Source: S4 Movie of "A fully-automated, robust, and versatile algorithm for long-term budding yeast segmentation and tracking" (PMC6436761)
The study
The authors develop software that outlines single budding yeast cells (Saccharomyces cerevisiae) in time-lapse images and follows them over time, and test it on different cell types, treatments and imaging conditions. The software works backwards from the last time point, using each outline as the starting point for the preceding image.

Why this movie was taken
It is one of a series with 0, 3, 6, 9 or 12 nM mating pheromone (alpha-factor); this one is 3 nM. The cells are cln1 cln2 cln3 mutants (bar1 background) whose only G1 cyclin, CLN2, is under the MET3 promoter. They sit in a microfluidic chamber at 25°C and received SCD medium for 1 h, then SCD with pheromone and 10X methionine (to arrest the cell cycle) for 5.5 h. Phase contrast, 63X objective, one image every 1.5 min; the printed clock runs from 1.5 to 388.5 min. Right: phase image alone. Left: the same image with the software's outlines, colours distinguishing individual cells. Bright rims around cells are phase halos. No fluorescence is shown; no scale bar.

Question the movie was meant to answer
How do the cells' number, size and shape change over the recording, if at all, and how do the drawn outlines compare with the cells in the phase image?

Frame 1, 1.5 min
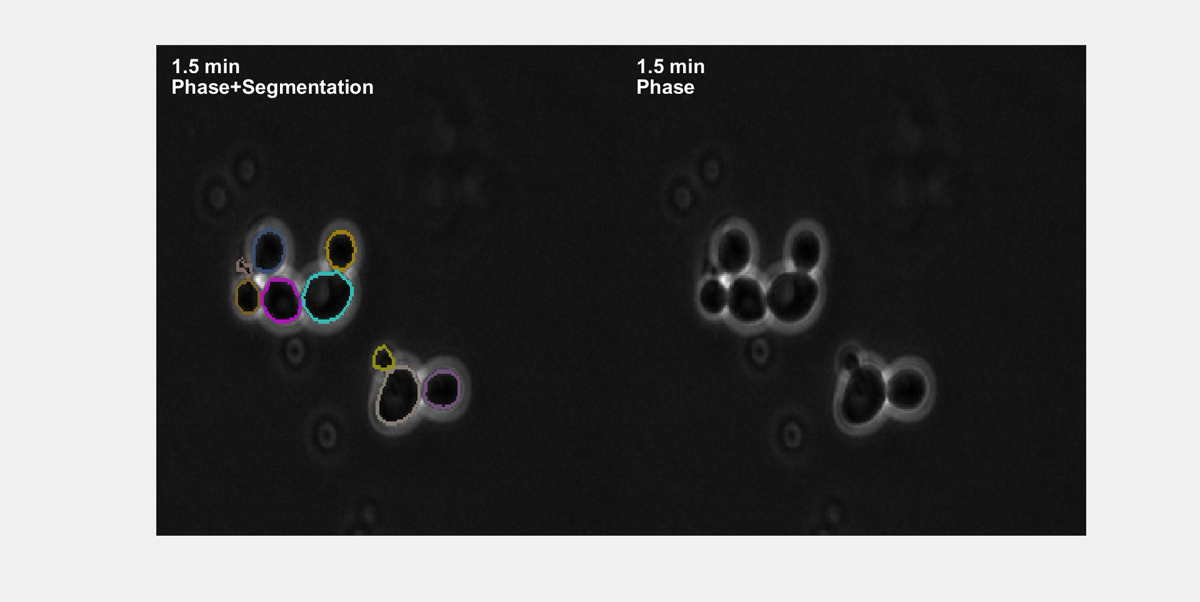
These budding yeast are still in medium without added methionine or pheromone, if the clock starts with the first hour of SCD, so MET3-driven CLN2 should be on and the cells free to cycle. Cln2 with Cdk1 normally carries a cell through Start, into DNA replication and budding. Methionine will soon switch off this only G1 cyclin: cells already past Start should finish dividing, then arrest in G1 while still growing. Pheromone, known from other work to act through the receptor Ste2 and a MAPK cascade, can polarize growth of arrested cells into a mating projection. Without the Bar1 protease, the cells cannot degrade it efficiently, so the test is what 3 nM does to their shape.

The cells now appear to be at mixed cycle stages. Two clusters hold mostly round to oval cells of different sizes. One elongated cell in the lower cluster carries a small body that is probably a bud, and the paired large and smaller cells in the upper cluster may be mother and daughter, though phase contrast cannot show whether they have separated. No mating projection is evident.

Nine outlines are drawn. Most follow the dark cell bodies inside their halos, but a ragged one beside the smallest round cell marks a tiny, poorly resolved object, possibly an early bud traced back from later frames.

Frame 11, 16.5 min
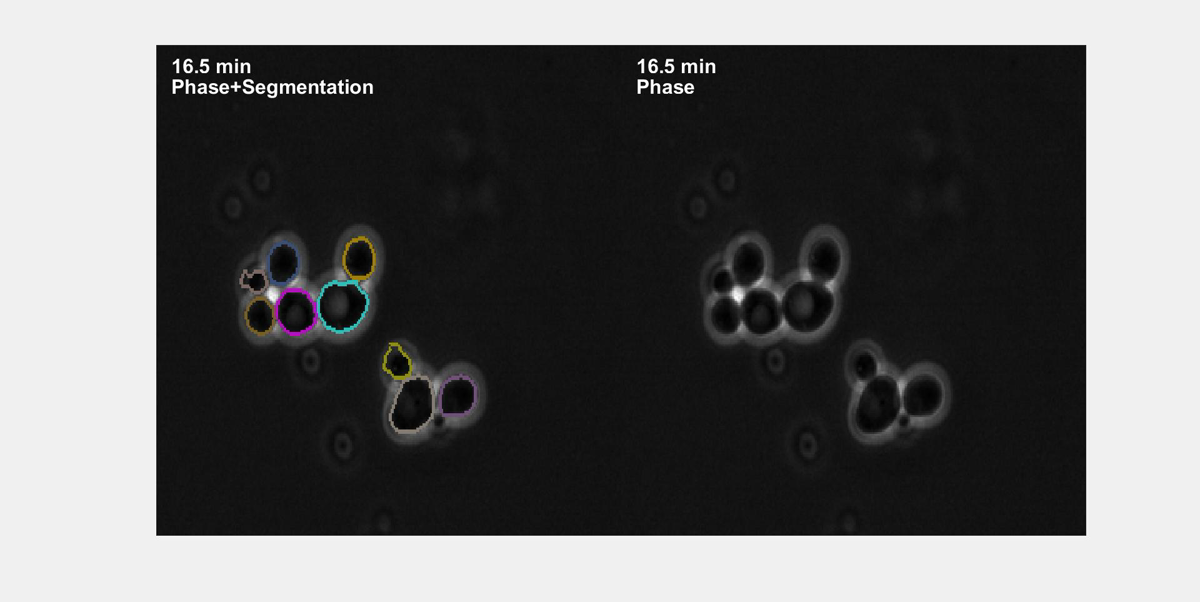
The cells are still cycling, as expected if MET3-driven CLN2 is still on, and how each one grows depends on its cycle stage. Once past Start, a yeast cell uses Cdc42 and actin cables to steer secretion into the bud, so the mother hardly enlarges. That fits the elongated cell, which gains only about 3% in area while its small body more than doubles. The poorly resolved object in the upper cluster is now a distinct dark, round body, which strengthens the earlier reading of it as a young bud. The oval cell above it stays the same size while the smallest round cell grows, so the oval cell is the likelier mother.

Cells without a bud grow all over: the smallest round cell and the oval cell above the largest one each gain about a fifth in area in 15 min, as expected in G1 before Start.

A third tiny body has emerged by about 12 min at the junction of the two lower cells. It is probably a new bud of the rounder cell, since the elongated one already carries a bud, but phase contrast cannot show the connection.

The count stays at nine outlines because this newest body has none. Outlines fit the large cells well, but those of the two small bodies have spikes that their rounder phase images lack.

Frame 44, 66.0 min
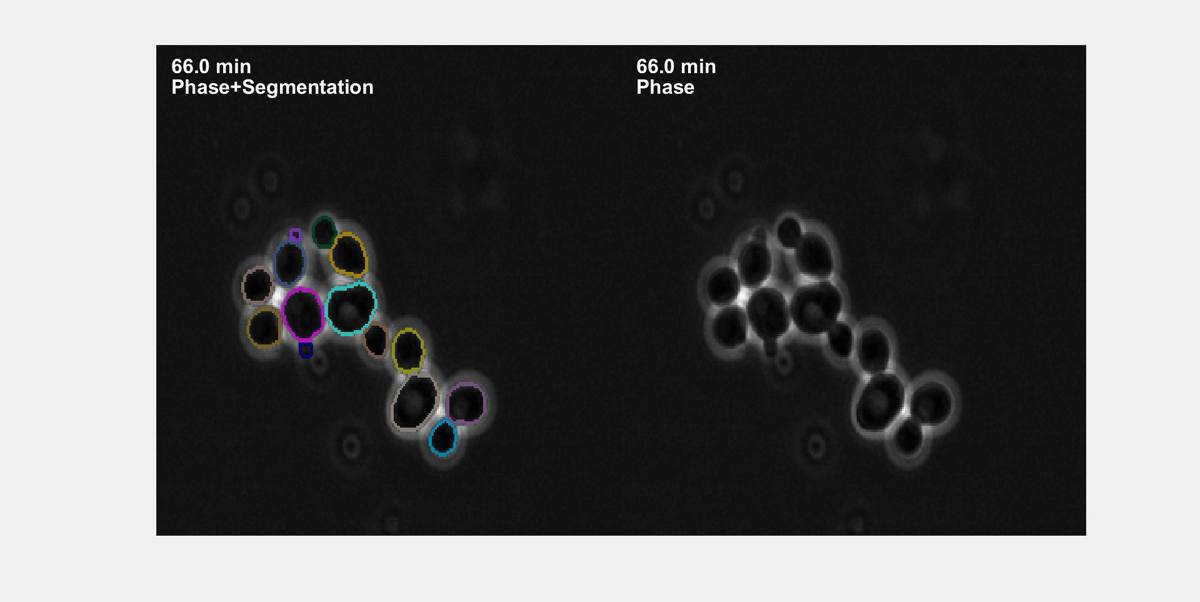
Four more cells in the upper cluster have budded, so G1 cyclin activity was sufficient for Start before the medium change. The largest cell bulges from about 35 min and carries a distinct bud by 40 min; its oval neighbour starts a tip near 41 min, a clear bud by 45 min. Two others begin to point at about 52–54 min. These late tips could resemble mating projections, but by 66 min they look like small buds, and they began before pheromone was due at 60 min. Cells committed this late should still finish their cycle. Six minutes of methionine and pheromone is probably too short to change shape visibly.

The earlier buds have enlarged and rounded, while the largest cell and the elongated one gain 5% or less, as expected for secretion directed into buds. The smallest round cell of the start, still unbudded, gains over a third in area. The largest cell's bud now bridges the two clusters. Phase contrast cannot show which buds have separated.

Outlines rise from nine to fourteen through budding and delayed detection of the earlier junction bud. Newborn buds are missed or drawn as points on their mothers, then outlined separately; the older buds' spiky contours have become smooth.

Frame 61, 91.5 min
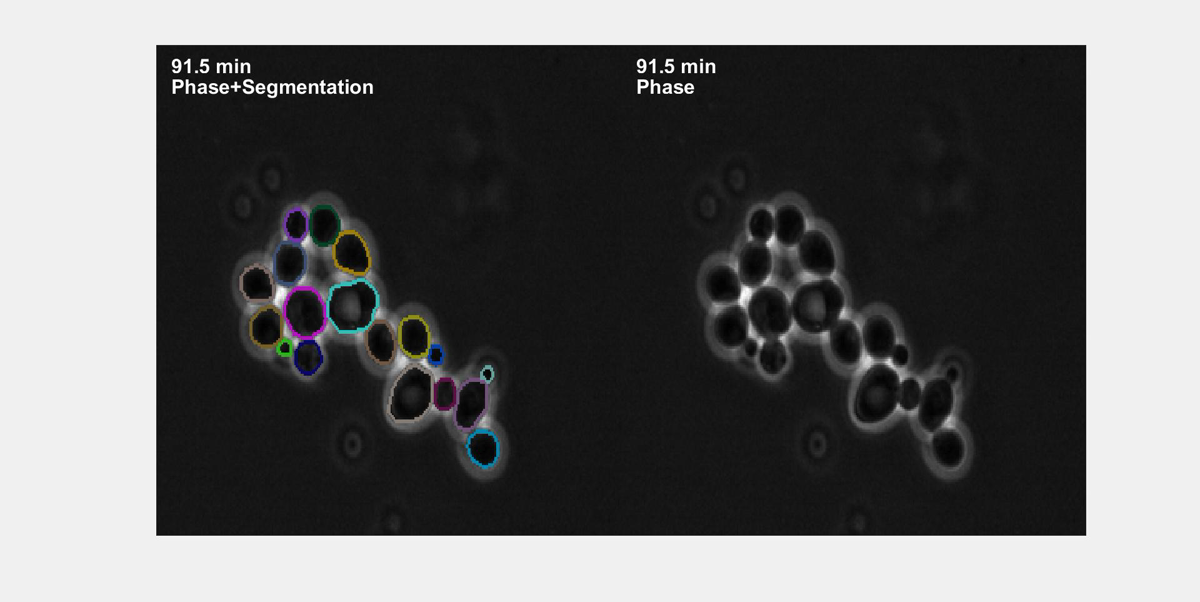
Cells that committed earlier are still completing their cycles after methionine and pheromone were due. Four more buds begin between about 74 and 80 min, on two cells of the lower group, beside the lowest upper-cluster cell, and between the large elongated cell and its rounder neighbour (probably the elongated cell's bud). Budding lags Start, and medium exchange and CLN2 mRNA decay take time, so buds only 15–20 min after the switch probably come from cells that passed Start before or near it. The rounder cell looks pointed at about 76–81 min, like an early mating projection, but its tip becomes a distinct round body from about 84 min, favouring a bud.

Earlier buds keep enlarging while their mothers change by only a few per cent. As the new bud grows between them, the rounder cell turns and shifts away from the elongated cell, its presumed older daughter moving with it, which supports that parentage.

Outlines rise from fourteen to eighteen. New buds are first missed or drawn as spikes on the mother; the rounder cell's is outlined only from 90 min.

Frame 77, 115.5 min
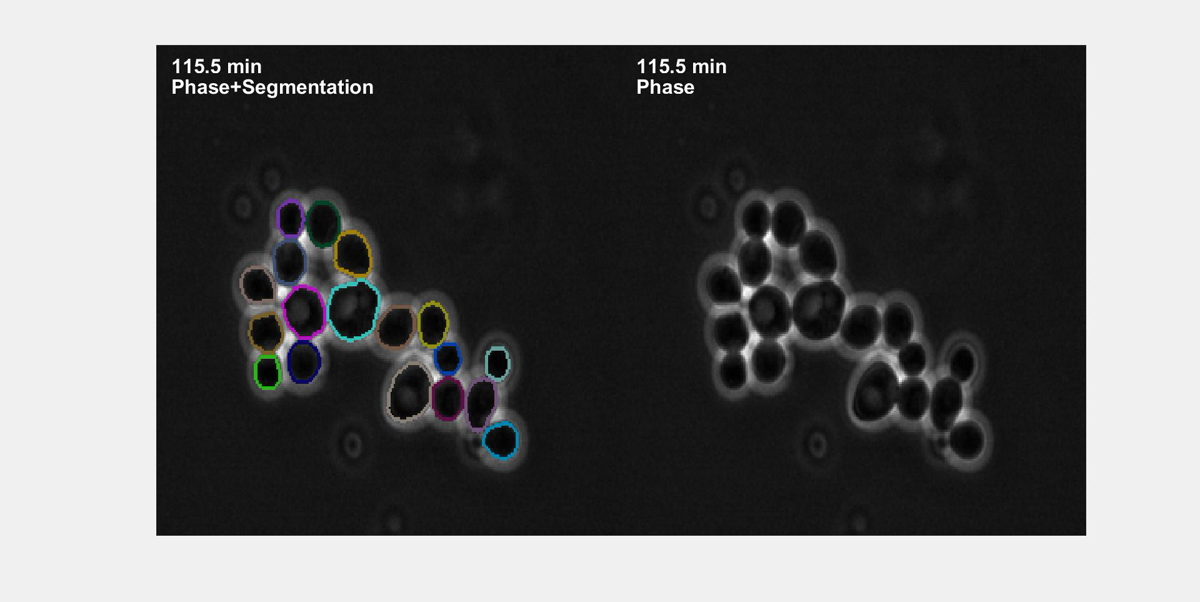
The yeast are mostly finishing cycles they committed to earlier, but some are already growing as single cells again. The four youngest buds swell strongly, those on the rounder lower cell and beside the lowest upper-cluster cell more than doubling in width, while the cells next to these buds change by less than 5%. Continued secretion into buds is expected, because cells past Start no longer depend on Cln2. The largest cell behaves differently: its own bud is old and probably separated, and it gains about a sixth in area, while that former bud gains a third. Growth without a new bud fits cells back in G1.

A new tiny body appears beside the lowest cell, distinct by about 110 min. It is probably a late bud started on residual Cln2, but a short mating projection or an out-of-focus object is possible. No other cell shows a clear projection, and budding has slowed, which fits falling Cln2 without proving arrest.

Growing buds probably push their neighbours: the largest cell's presumed daughter and the adjoining cell turn and shift.

The count stays at eighteen outlines. They follow the enlarging buds well, but the new body has none, although the lowest cell's outline grows angular beside it from about 108 min.

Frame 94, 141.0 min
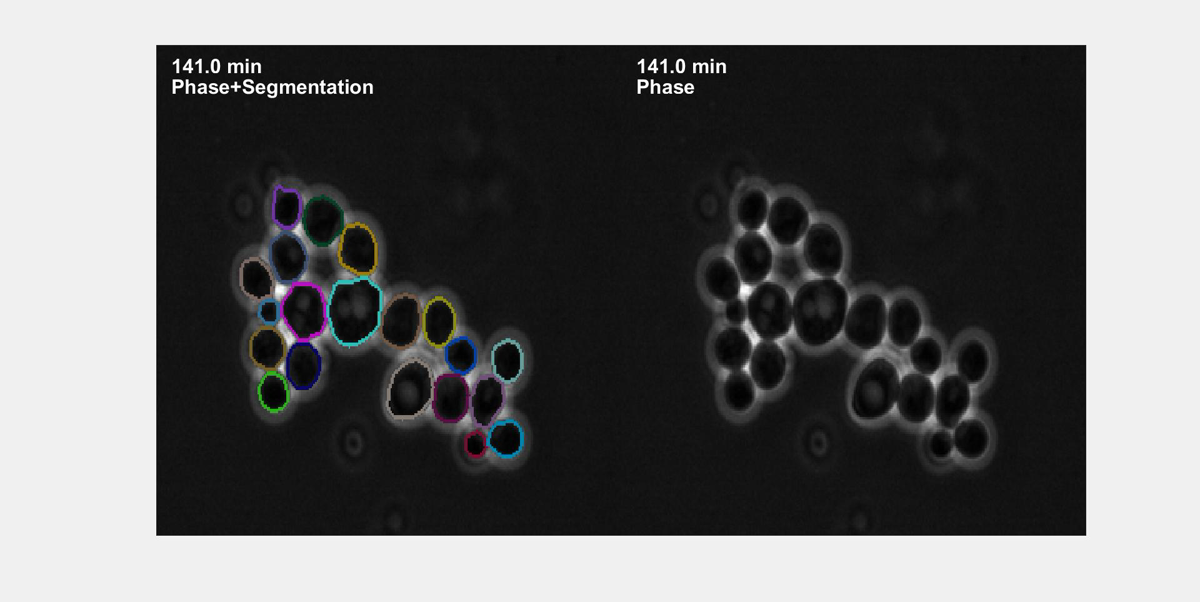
Most of these cells have stopped starting buds and have returned to growing as cell bodies, but the arrest is not yet complete an hour after the scheduled switch. The largest cell gains about 23% in area, and most other cells without a young bud gain 15–40%, as expected when Start is blocked but biosynthesis continues.

The late body beside the lowest cell swells and rounds, which favours a bud over a projection or an out-of-focus object. The lowest cell itself does not grow at all, as expected of a mother feeding its bud. Another tiny body emerges at about 118 min in the upper cluster, wedged among three cells, and is clearly round by 141 min. The uppermost of the three grows least, so it may be the mother. This bud probably reflects Start passed on residual Cln2, though leaky MET3 expression is possible.

As the wedged bud expands, the cell below it shifts away, and that cell's smaller neighbour swings around beneath it, probably pushed by the growth. No projection is clear, so 3 nM pheromone has not yet visibly reshaped the cells.

Outlines rise from eighteen to twenty. The two buds are traced from about 118 and 120 min, at first as specks. The topmost small cell's outline gains a corner at 141 min, possibly an emerging tip or a contour error.

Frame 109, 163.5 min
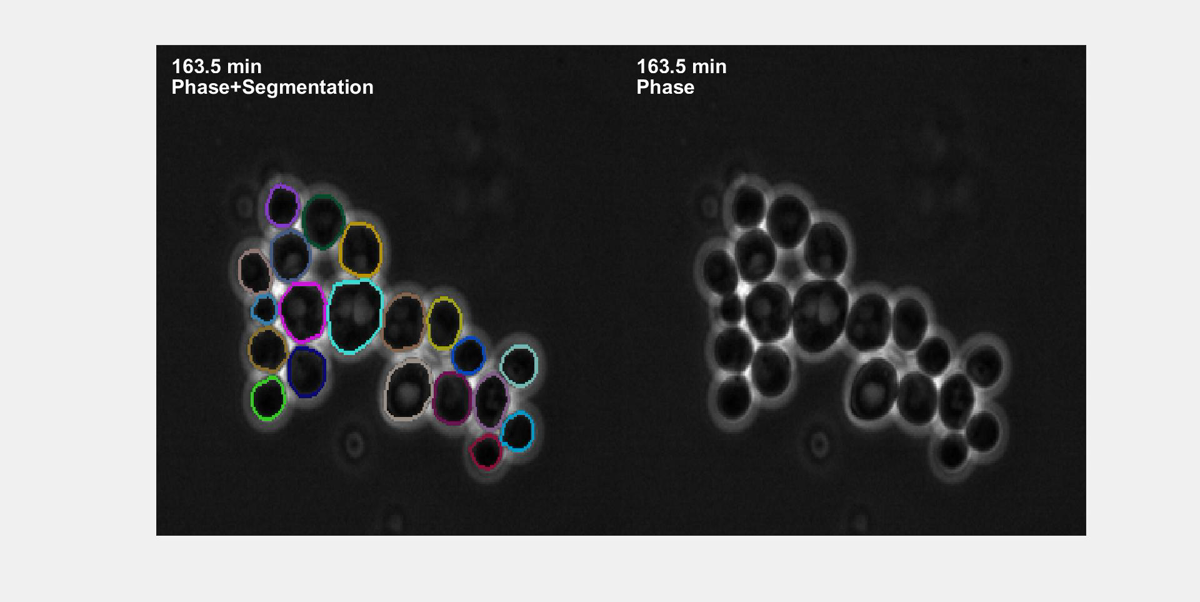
The arrest now looks close to complete: for the first time in about two hours, no cell starts a bud. Methionine has probably drained the cells of Cln2, so those in G1 cannot pass Start, though pheromone could contribute and phase contrast cannot show cycle stage.

Growth continues without new budding, and now nearly everywhere: almost every cell gains between 6 and 25% in area, the largest about 13%. The exception is the lowest cell, which still does not enlarge while its late bud more than doubles; that fits a mother whose secretion still goes to its bud. The pair swings around as the bud swells, fastest between about 148 and 156 min. The bud wedged in the upper cluster gains over 40%, less than the other late bud but more than any mature cell. The largest cell lengthens a little more than it widens, too weakly to call a mating projection.

All twenty outlines persist and fit well. The topmost small cell's corner disappears by about 160 min, favouring a contour error over an emerging tip.

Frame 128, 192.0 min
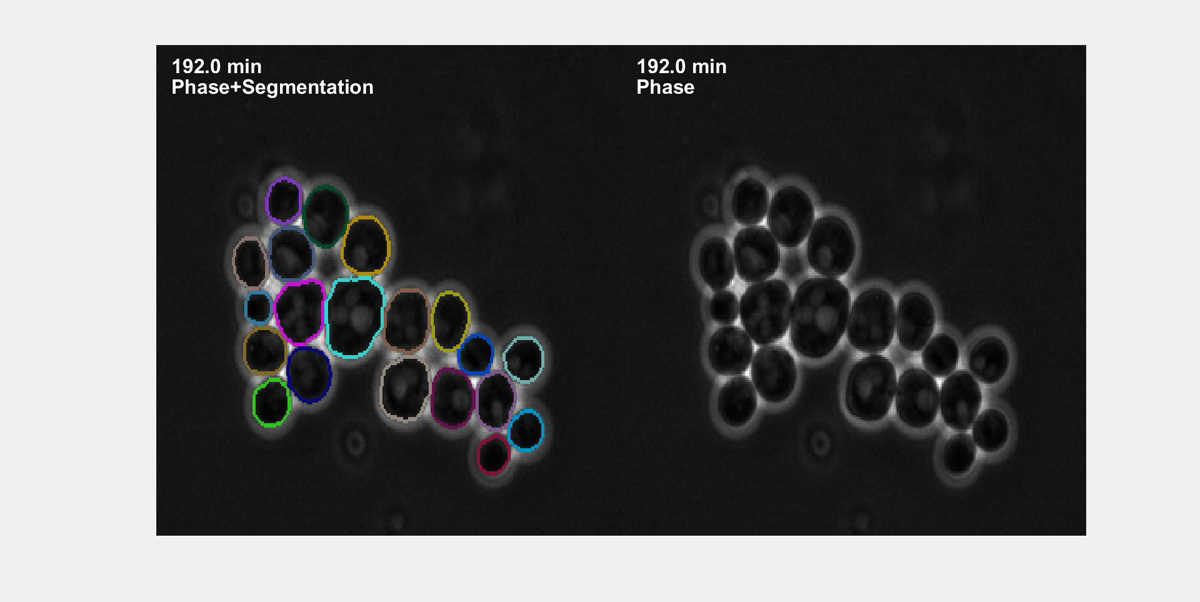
The arrest is holding while growth continues, just over two hours after the scheduled switch: no cell starts a bud, yet every one enlarges. Losing Cln2 blocks Start but not protein synthesis or wall expansion, so cells held in G1 keep gaining mass. Most gain 15–33% in area over this half hour, including the large cell bordering the largest one and the lowest cells of the upper cluster. The lowest cell of the colony resumes growth after a long pause, suggesting that its late bud no longer takes all its secretion. The bud wedged in the upper cluster gains about half its area, the fastest relative growth in the colony, so crowding does not stop it; it is small mainly because it began late.

The largest cell lengthens about twice as much as it widens, a first hint that its growth is favouring one axis. One presumed daughter near it also becomes longer, but stays a smooth oval. No cell forms a clear projection, so 3 nM pheromone has not evidently focused growth at one site.

Several bigger cells show pale, shifting internal bodies, probably vacuoles, whose lower refractive index brightens them in phase contrast.

All twenty outlines persist and follow the enlarging cells closely.

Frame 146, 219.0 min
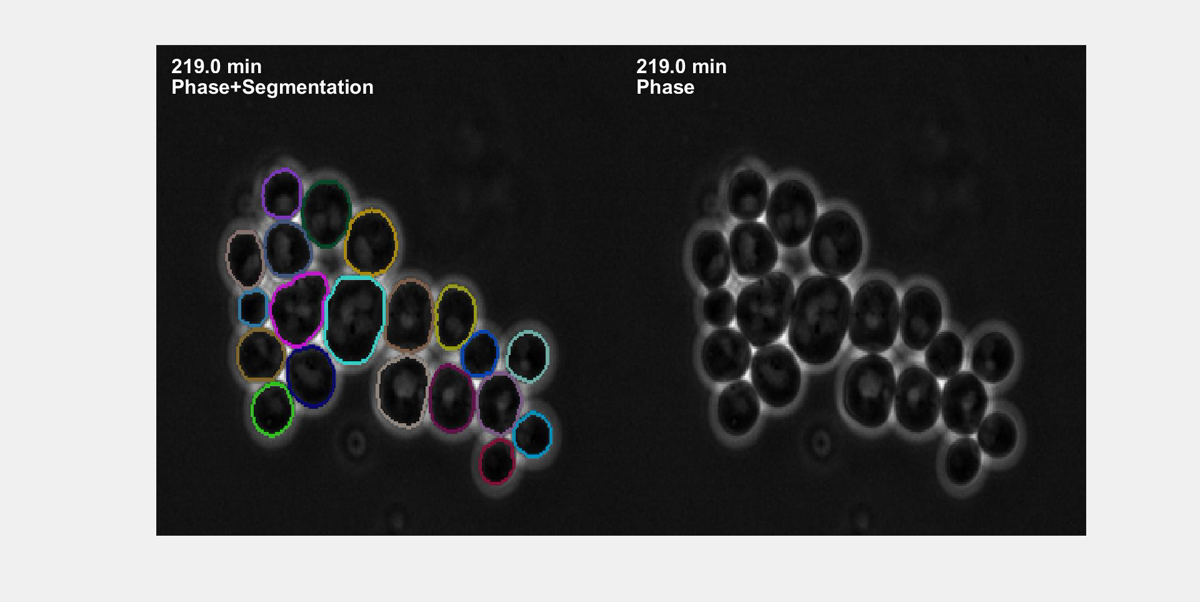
The arrest still holds more than two and a half hours after the scheduled switch: no bud appears, and the cells keep gaining size, as expected when Start is blocked but biosynthesis continues. Most gain 15–30% in area, the small late-born cell in the upper cluster about a fifth like the rest. The packed cells move slightly apart, probably pushed by one another's growth.

Two cells now put their growth mainly into length. The largest cell lengthens by about a tenth while its width stays almost fixed, mostly at its free lower end. The large cell bordering it changes shape more abruptly: from about 201 to 205 min its upper side draws out into a blunt corner, which persists and extends into the gap between its neighbours, making the cell nearly a fifth longer. Pheromone may be starting to focus secretion and wall growth there, but a cell squeezed by its neighbours could also swell into the free space, so this is only a possible early projection. The other cells remain round or oval.

All twenty outlines persist, and this cell's outline follows the corner visible in phase.

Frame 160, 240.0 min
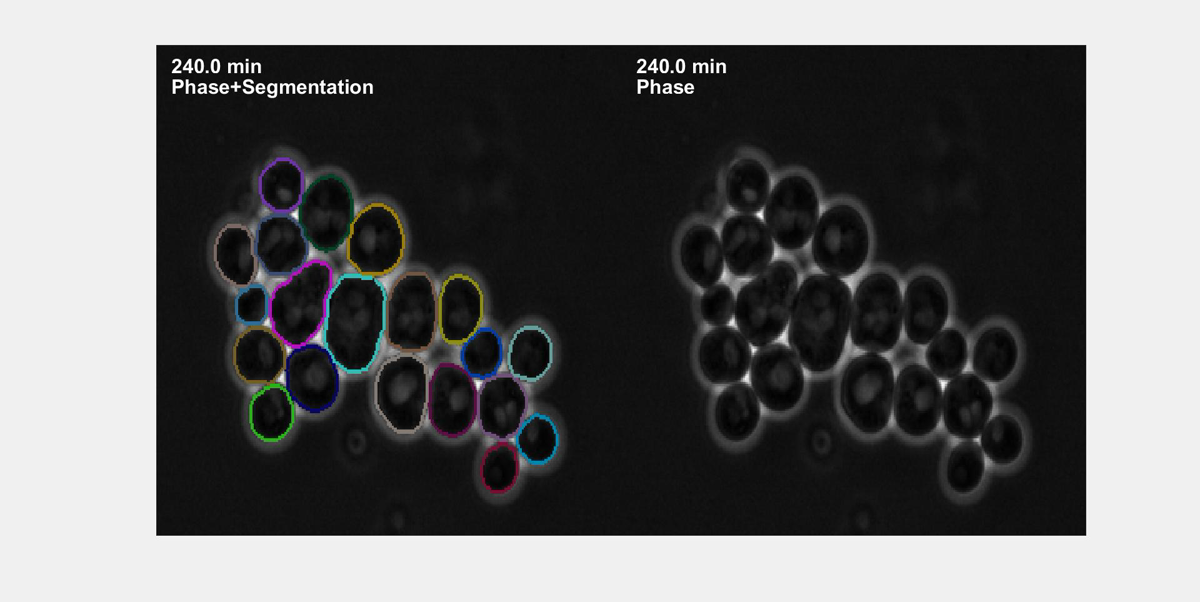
One cell's growth is becoming clearly directional while the arrest holds: no bud appears three hours after the scheduled switch. The large cell bordering the largest one keeps extending its blunt upper corner into the gap, steadily through the interval. Its opposite end barely moves, so the cell lengthens by nearly a fifth in 21 min and turns pear-shaped. One-ended growth sustained this long strengthens the case for pheromone-guided secretion, probably through Cdc42 and actin, but the lobe is broad and occupies the only free space, so confinement could still shape it.

The largest cell also lengthens by about a tenth without widening, mainly at its free lower end, which tapers slightly; that may be weaker polarization. Most others broaden as round or oval cells, gaining 15–25% in area, and the smallest upper-cluster cell grows in step with them. The upper cells spread outward, probably pushed by this growth.

All twenty outlines persist and follow the advancing lobe. A notch in a presumed daughter's outline at 237 min is gone by 240, so it was probably a contour error.

